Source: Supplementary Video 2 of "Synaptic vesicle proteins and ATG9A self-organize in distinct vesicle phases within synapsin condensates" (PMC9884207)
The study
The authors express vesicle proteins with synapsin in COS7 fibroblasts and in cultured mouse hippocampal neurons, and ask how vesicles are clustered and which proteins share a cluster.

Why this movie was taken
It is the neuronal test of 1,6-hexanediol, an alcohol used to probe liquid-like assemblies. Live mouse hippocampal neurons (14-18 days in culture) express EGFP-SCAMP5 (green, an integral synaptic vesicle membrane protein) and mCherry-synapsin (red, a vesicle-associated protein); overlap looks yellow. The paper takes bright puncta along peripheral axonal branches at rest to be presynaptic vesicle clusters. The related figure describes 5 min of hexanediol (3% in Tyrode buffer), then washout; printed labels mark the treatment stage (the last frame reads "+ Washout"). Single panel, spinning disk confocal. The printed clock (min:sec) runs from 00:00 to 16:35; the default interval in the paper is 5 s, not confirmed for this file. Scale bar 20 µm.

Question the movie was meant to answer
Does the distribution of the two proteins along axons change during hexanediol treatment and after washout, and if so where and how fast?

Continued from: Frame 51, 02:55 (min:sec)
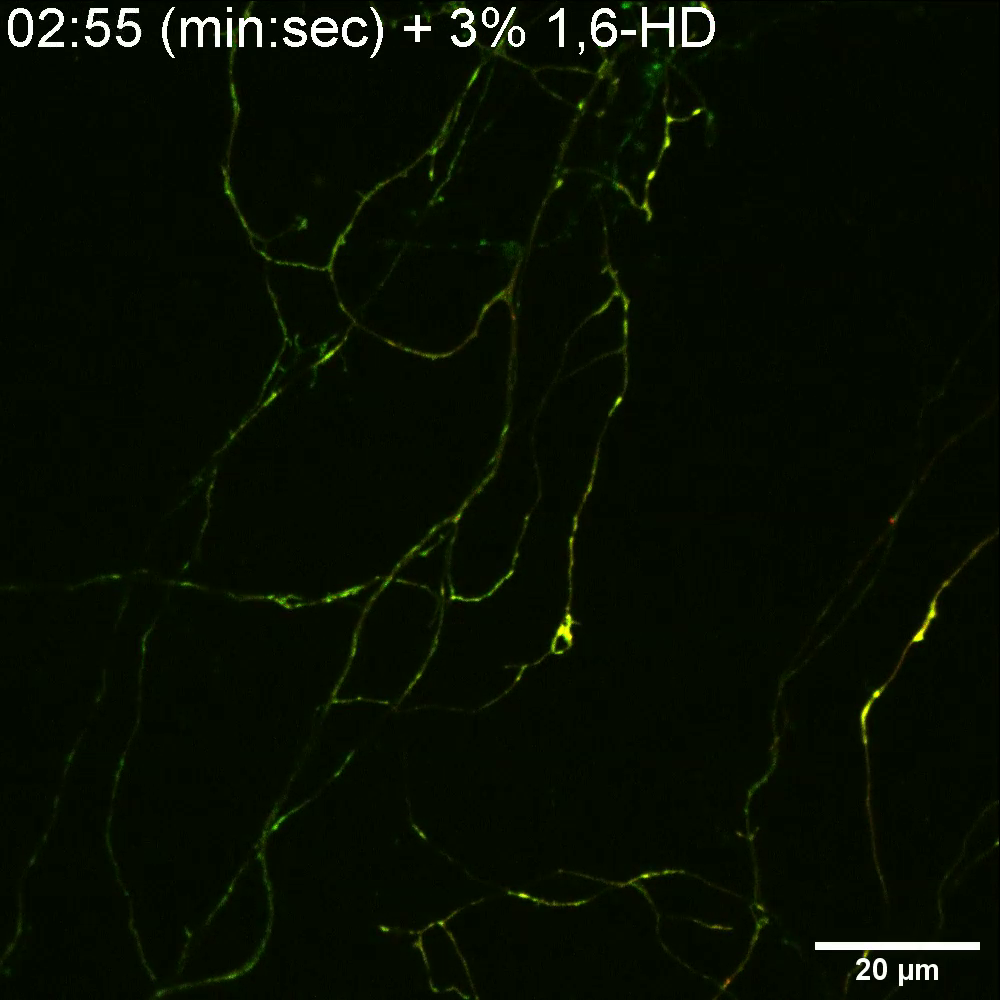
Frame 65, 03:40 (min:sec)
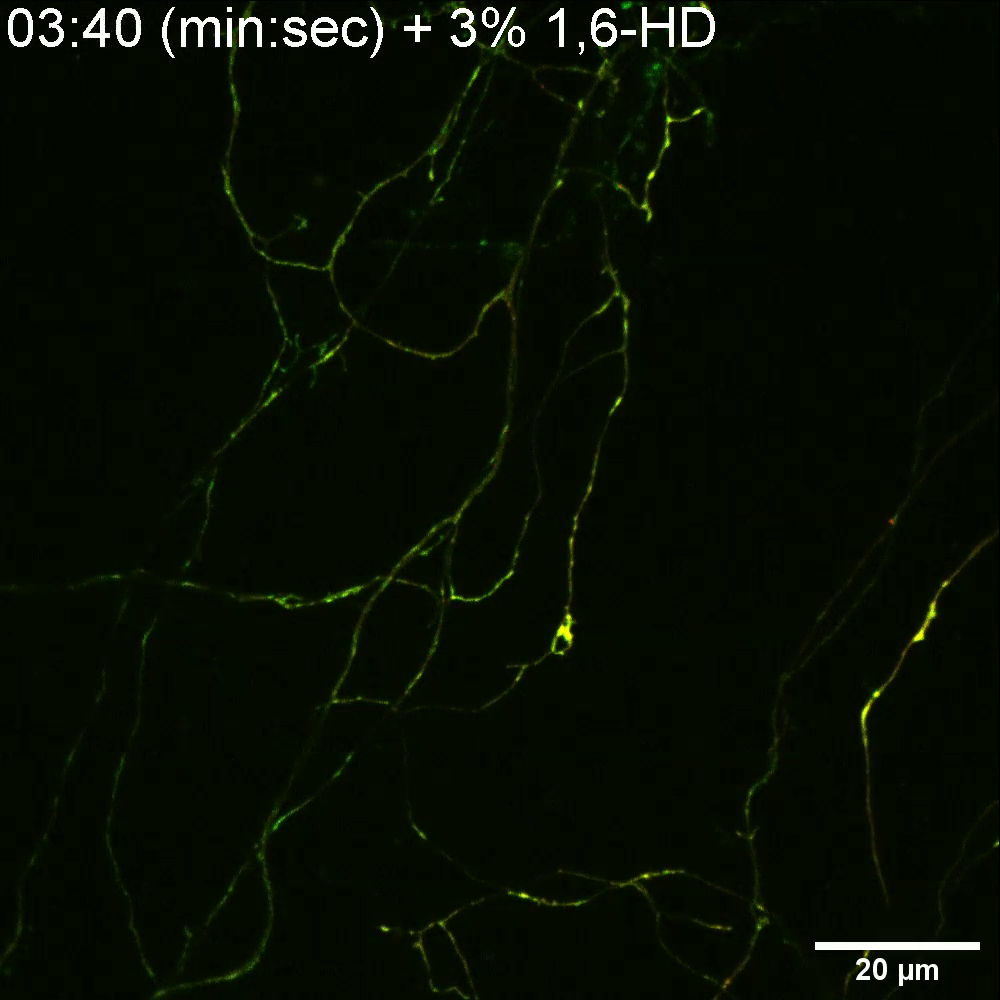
The axons keep their small clusters dispersed under hexanediol, yet they still carry cargo. The synapsin-rich spot that had come down the thick process turns into the branch below and runs about 22 µm along it in 40 s, some 0.6 µm/s, with one brief pause, before it is lost from view at the branch's far end. That speed and steady direction fit motor-driven transport on microtubules, so motors, tracks and energy supply survive the treatment. What the spot carries is unknown; a degradative organelle, in which mCherry outlasts EGFP, is one guess.

Over the same 45 s the small clusters neither re-form nor visibly break down further. SCAMP5 and synapsin still fill the same branches, and the remaining beads and the looped bouton stay in place. The stretch beyond the right-hand accumulations stays clearly richer in synapsin than at rest, with slight gains in both proteins, so there is no sign of synapsin leaking out of the axon or of mCherry bleaching selectively.

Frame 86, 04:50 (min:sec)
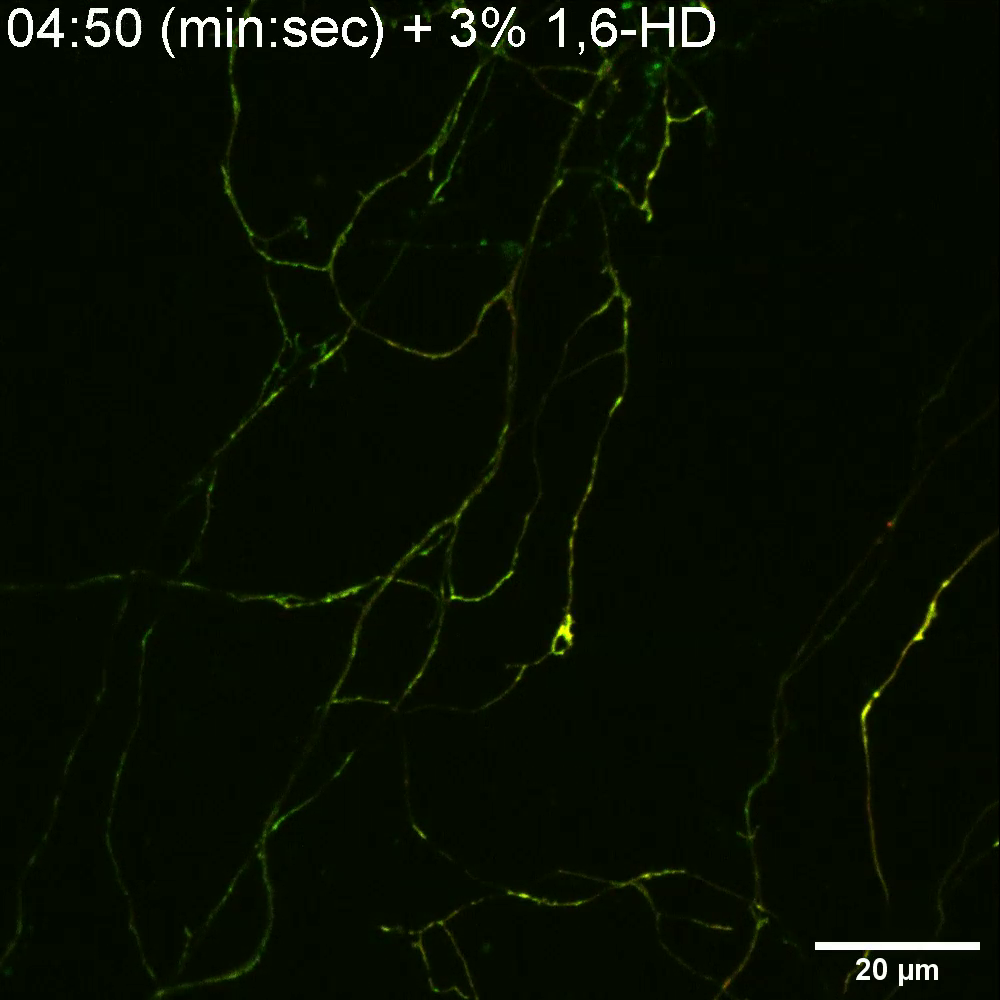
The axons remain dispersed after more than four and a half minutes in hexanediol, and the large right-hand accumulations are still feeding the axon beyond them. Over these 70 s that thin stretch gains nearly a third in both SCAMP5 and synapsin, and the filled length reaches a little farther, as the upper accumulation dims and smooths into the link. The extra SCAMP5 suggests that vesicles, or membrane they have delivered to the axon surface, are now following the synapsin that went ahead. Densely packed clusters therefore seem to come apart over minutes rather than resist the alcohol.

Elsewhere the small clusters are at their plateau: beads and links hardly change, the rim of the looped bouton stays filled, and the branches stay continuous, so these axons remain structurally intact late in the treatment.

Where the curved axon meets the thick process, small synapsin-rich spots appear around 03:55-04:10 and then stay while slowly fading, probably carried cargo that has stopped there. If washout rebuilds beads, it will show that the contacts can re-form; if not, lasting damage or slow regathering would both remain possible.

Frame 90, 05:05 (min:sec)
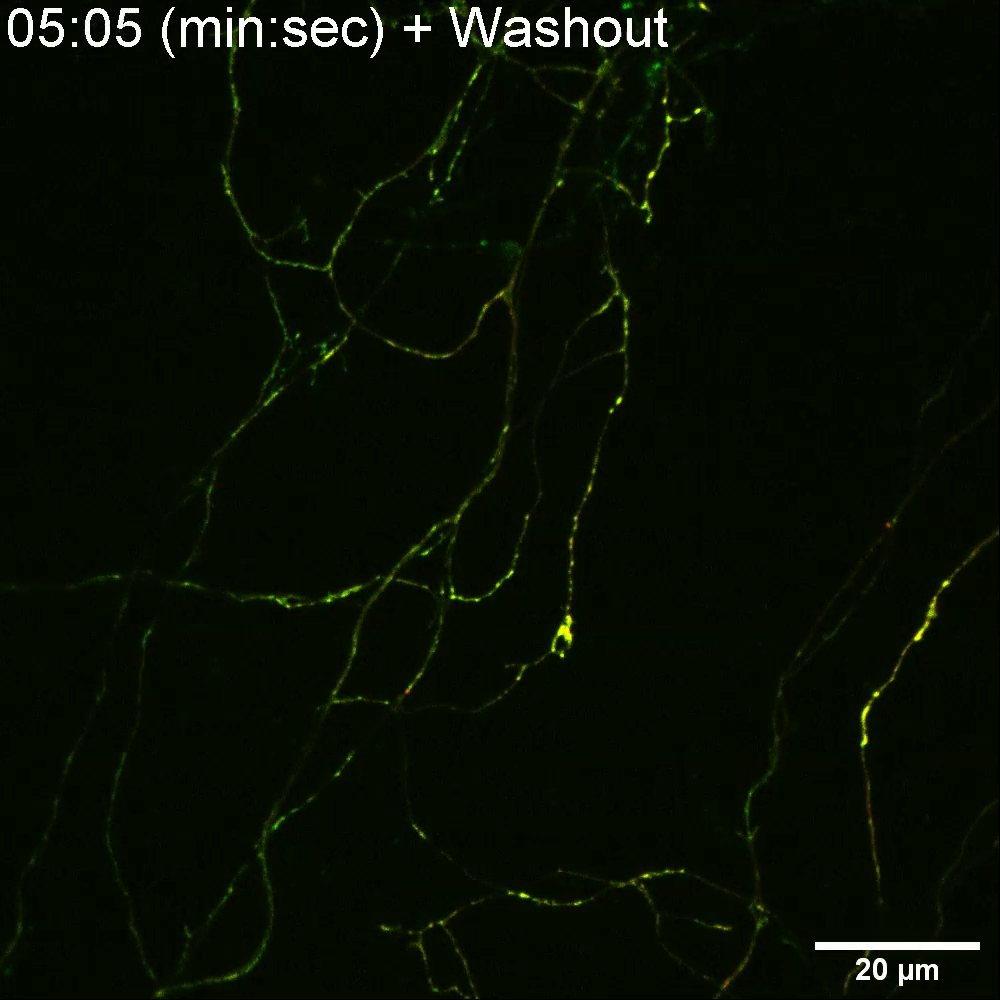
The axons begin to gather their dispersed vesicle material back into beads as soon as hexanediol is washed out. They stay smooth through 05:00, then become finely beaded within 5 s as the washout label appears. The branch leading to the looped bouton breaks into a row of small puncta, and the lower branches become more granular. SCAMP5 and synapsin brighten together in beads while the links dim, which fits weak contacts re-forming between nearby vesicles that still carry synapsin. Such short-range gathering could be this fast, whereas transport from distant sites could not.

Large accumulations respond too. At the lower end of the right-hand one a compact bead returns where one sat at rest, and the filled rim of the loop snaps into a single bead at its lowest point, where there was none. Material can thus regather at an old site or wherever it has been left.

Osmotic swelling is a serious alternative. Hexanediol that has entered the axon would draw in water as the bath is diluted, and swelling can bead axons. In the paper's fibroblast movie, however, tiny vesicle clusters also reappear as soon as washout starts, with no axon to bead. Lasting beads at the original sites would favour true reclustering.

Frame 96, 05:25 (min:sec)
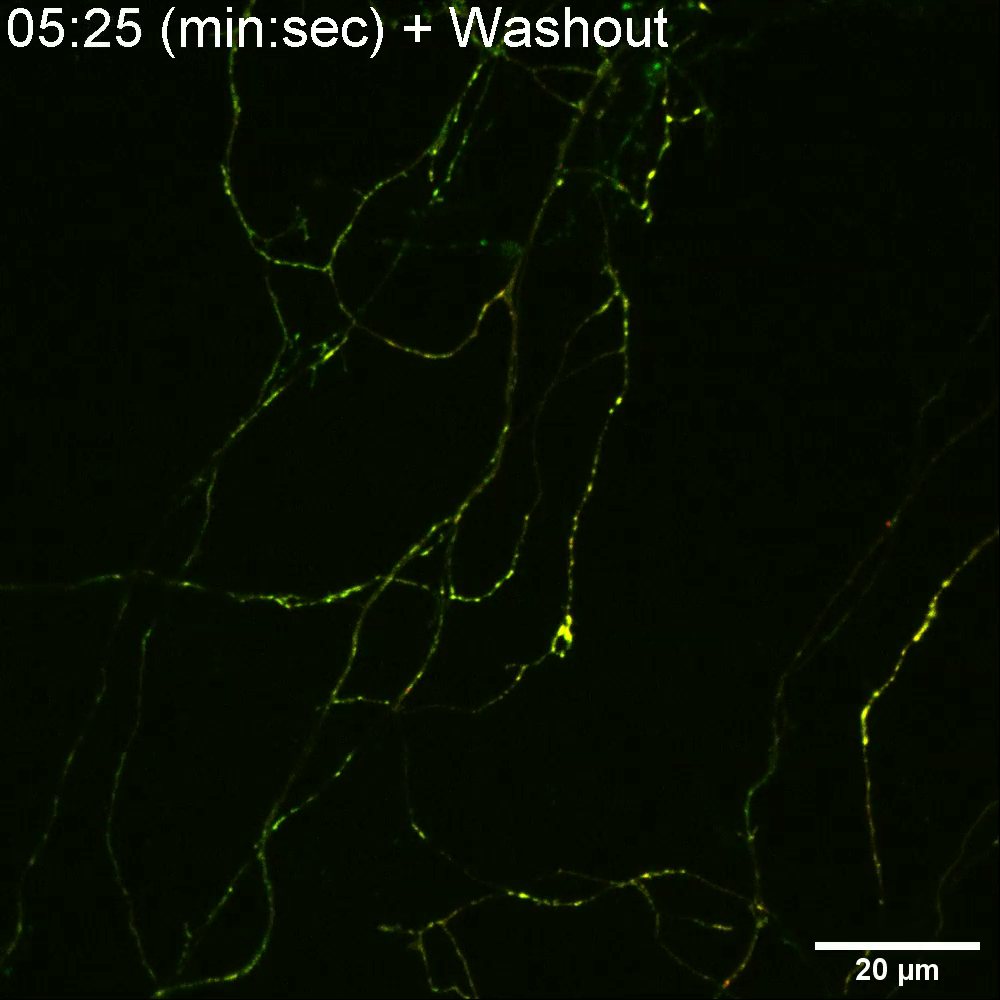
The axons keep the fine beads that appeared at the start of washout, and vesicle material gathers further, though more gradually. Over these 20 s some puncta stand out more from their links, on the beaded branch above the loop and on the curved axon, where the smooth stretch becomes more granular. SCAMP5 and synapsin still mostly share these beads, which fits nearby vesicles regathering locally into many small clusters rather than quickly refilling a few large boutons. Persistence makes a momentary focus change unlikely, but osmotic beading can outlast 20 s, so it is not excluded.

The compact bead at the lower end of the right-hand accumulation and the new one on the rim of the loop both stay, so they are lasting clusters rather than passing rearrangements. In the thin stretch beyond the right-hand accumulations the excess of synapsin begins to fall, perhaps because free synapsin is rebinding vesicles.

A small synapsin-rich spot on the lower branch, left of the loop, varies in brightness but hardly moves, and the fixed one near the right-hand axon also remains. Neither joins the vesicle beads, so they are probably organelles or aggregates rather than part of the regathering pool.

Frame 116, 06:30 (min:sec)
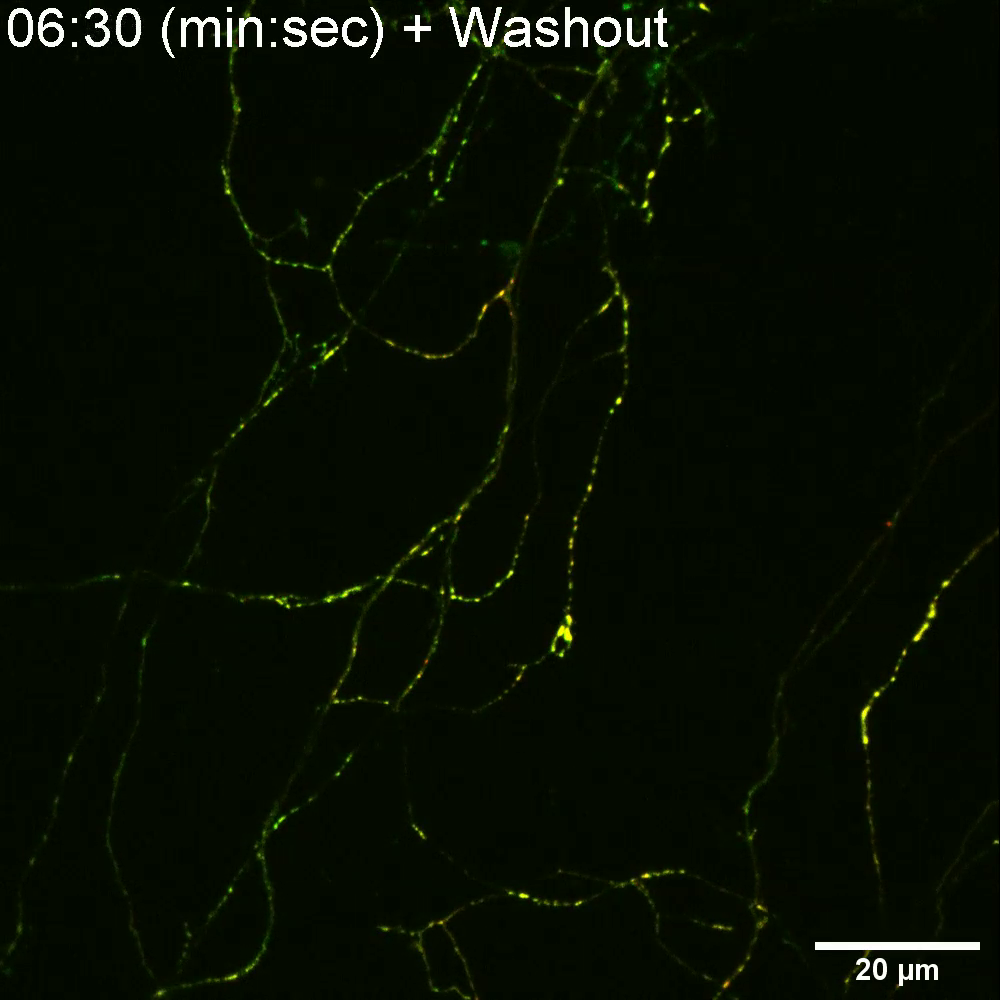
The axons continue to regather vesicle material into beads, now more slowly and over short distances. Over these 65 s the smooth stretches of the curved axon resolve into a row of separate puncta, and on the beaded branch above the loop and the right-hand axon above its accumulations, beads sharpen as the links between them darken. SCAMP5 and synapsin mostly share these beads, which fits neighbouring vesicles being recaptured as contacts strengthen. The gradual gain in contrast is less like osmotic beading, which should relax as hexanediol leaves, but does not exclude it. Many small, closely spaced beads suggest that clusters nucleate locally and have not yet merged.

Where the curved axon joins the thick process, synapsin rises by about a sixth while SCAMP5 hardly changes, perhaps soluble synapsin gathering faster than vesicles, or arrival of carried synapsin.

The synapsin-rich spot on the lower branch creeps about 4 µm up it, a continuous track averaging about 0.06 µm/s with pauses. It is probably a transported organelle, moving far more slowly than a typical motor-driven run.

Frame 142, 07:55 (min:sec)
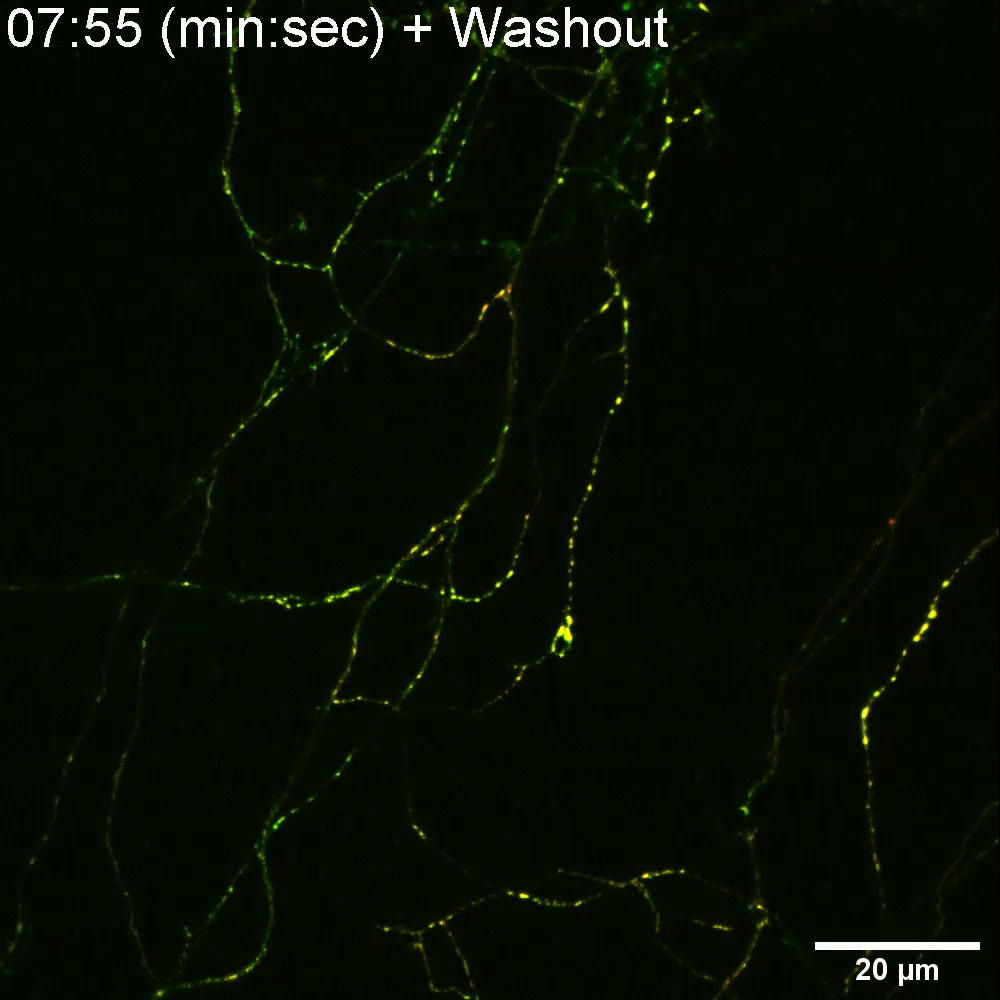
The axons keep gathering vesicle material into compact clusters, now nearly three minutes into washout. Over these 85 s the upper accumulation on the right-hand axon gradually resolves from elongated bars into a row of rounder puncta, and beads on the branch above the loop look rounder, with darker gaps. SCAMP5 and synapsin still mostly coincide, as expected if vesicles bound by synapsin condense locally. Rounding would fit a cohesive, liquid-like cluster, but bouton shape could also contribute. Beading that still sharpens this late is harder to explain by osmotic swelling, though lasting changes in axon shape remain possible.

A small SCAMP5-rich spot builds up at a bend of the thin process left of that axon, probably membrane collecting with little synapsin. The synapsin-rich patch where the curved axon joins the thick process persists, so it is not just a passing organelle. The synapsin-rich spot on the lower branch becomes fainter but can still be followed about 4 µm farther up, again at roughly 0.05 µm/s. The loop keeps its shape.

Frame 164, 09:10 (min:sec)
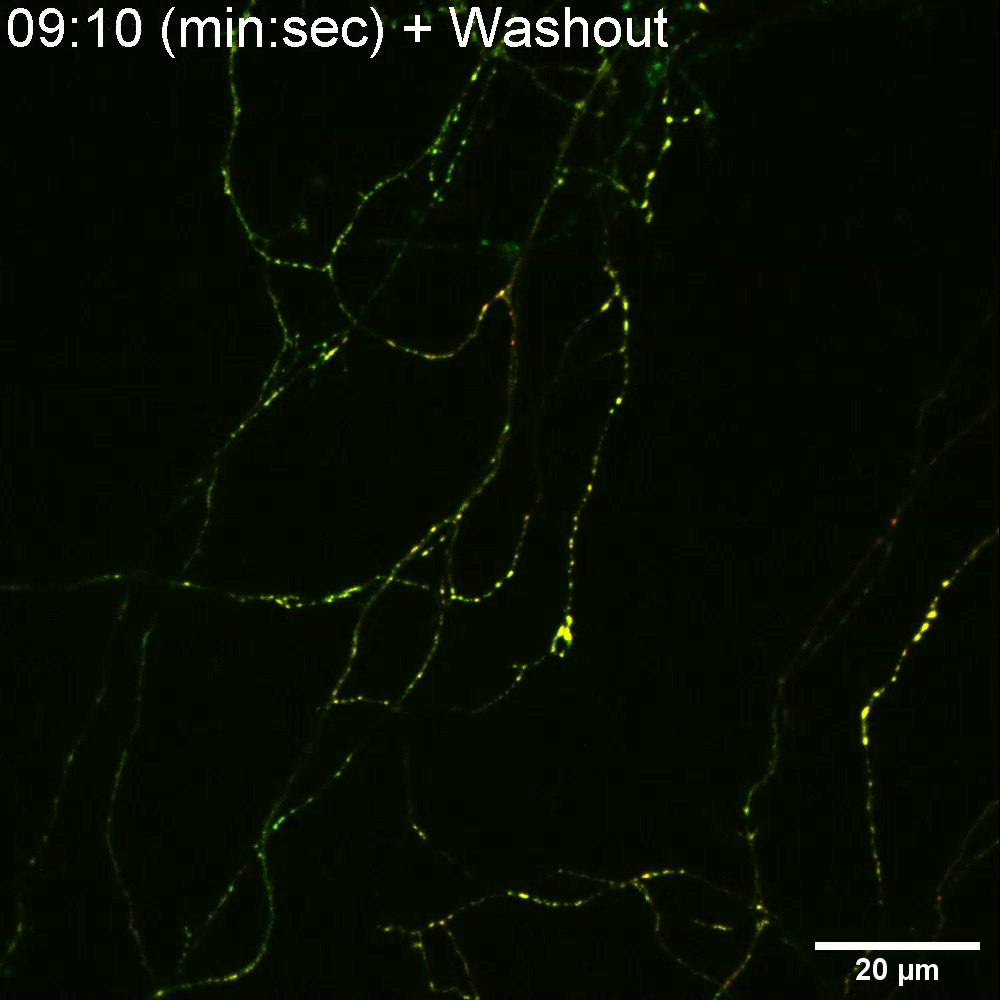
The axons largely hold the clusters rebuilt so far, so regathering has nearly levelled off about four minutes into washout. Over these 75 s most beads on the branch above the loop, the curved axon and the right-hand axon keep their positions and their mix of SCAMP5 and synapsin. Stable spacing without obvious fusion suggests that many small clusters are now held locally, perhaps because too little mobile material is left to enlarge them. The loop is unchanged.

The clearest movement is at the junction of the curved axon and the thick process, where a small synapsin-rich spot leaves and creeps about 6 µm down the thick process, averaging roughly 0.1 µm/s, while the junction loses a little synapsin. This is probably slow or intermittent transport of an organelle or synapsin packet; most of the junction's synapsin stays behind. The spot climbing the lower branch advances another 4 µm or so over the same time, so two such carriers are moving, toward each other. The SCAMP5-rich spot on the thin process weakens, so that accumulation was probably transient or drifted out of focus.

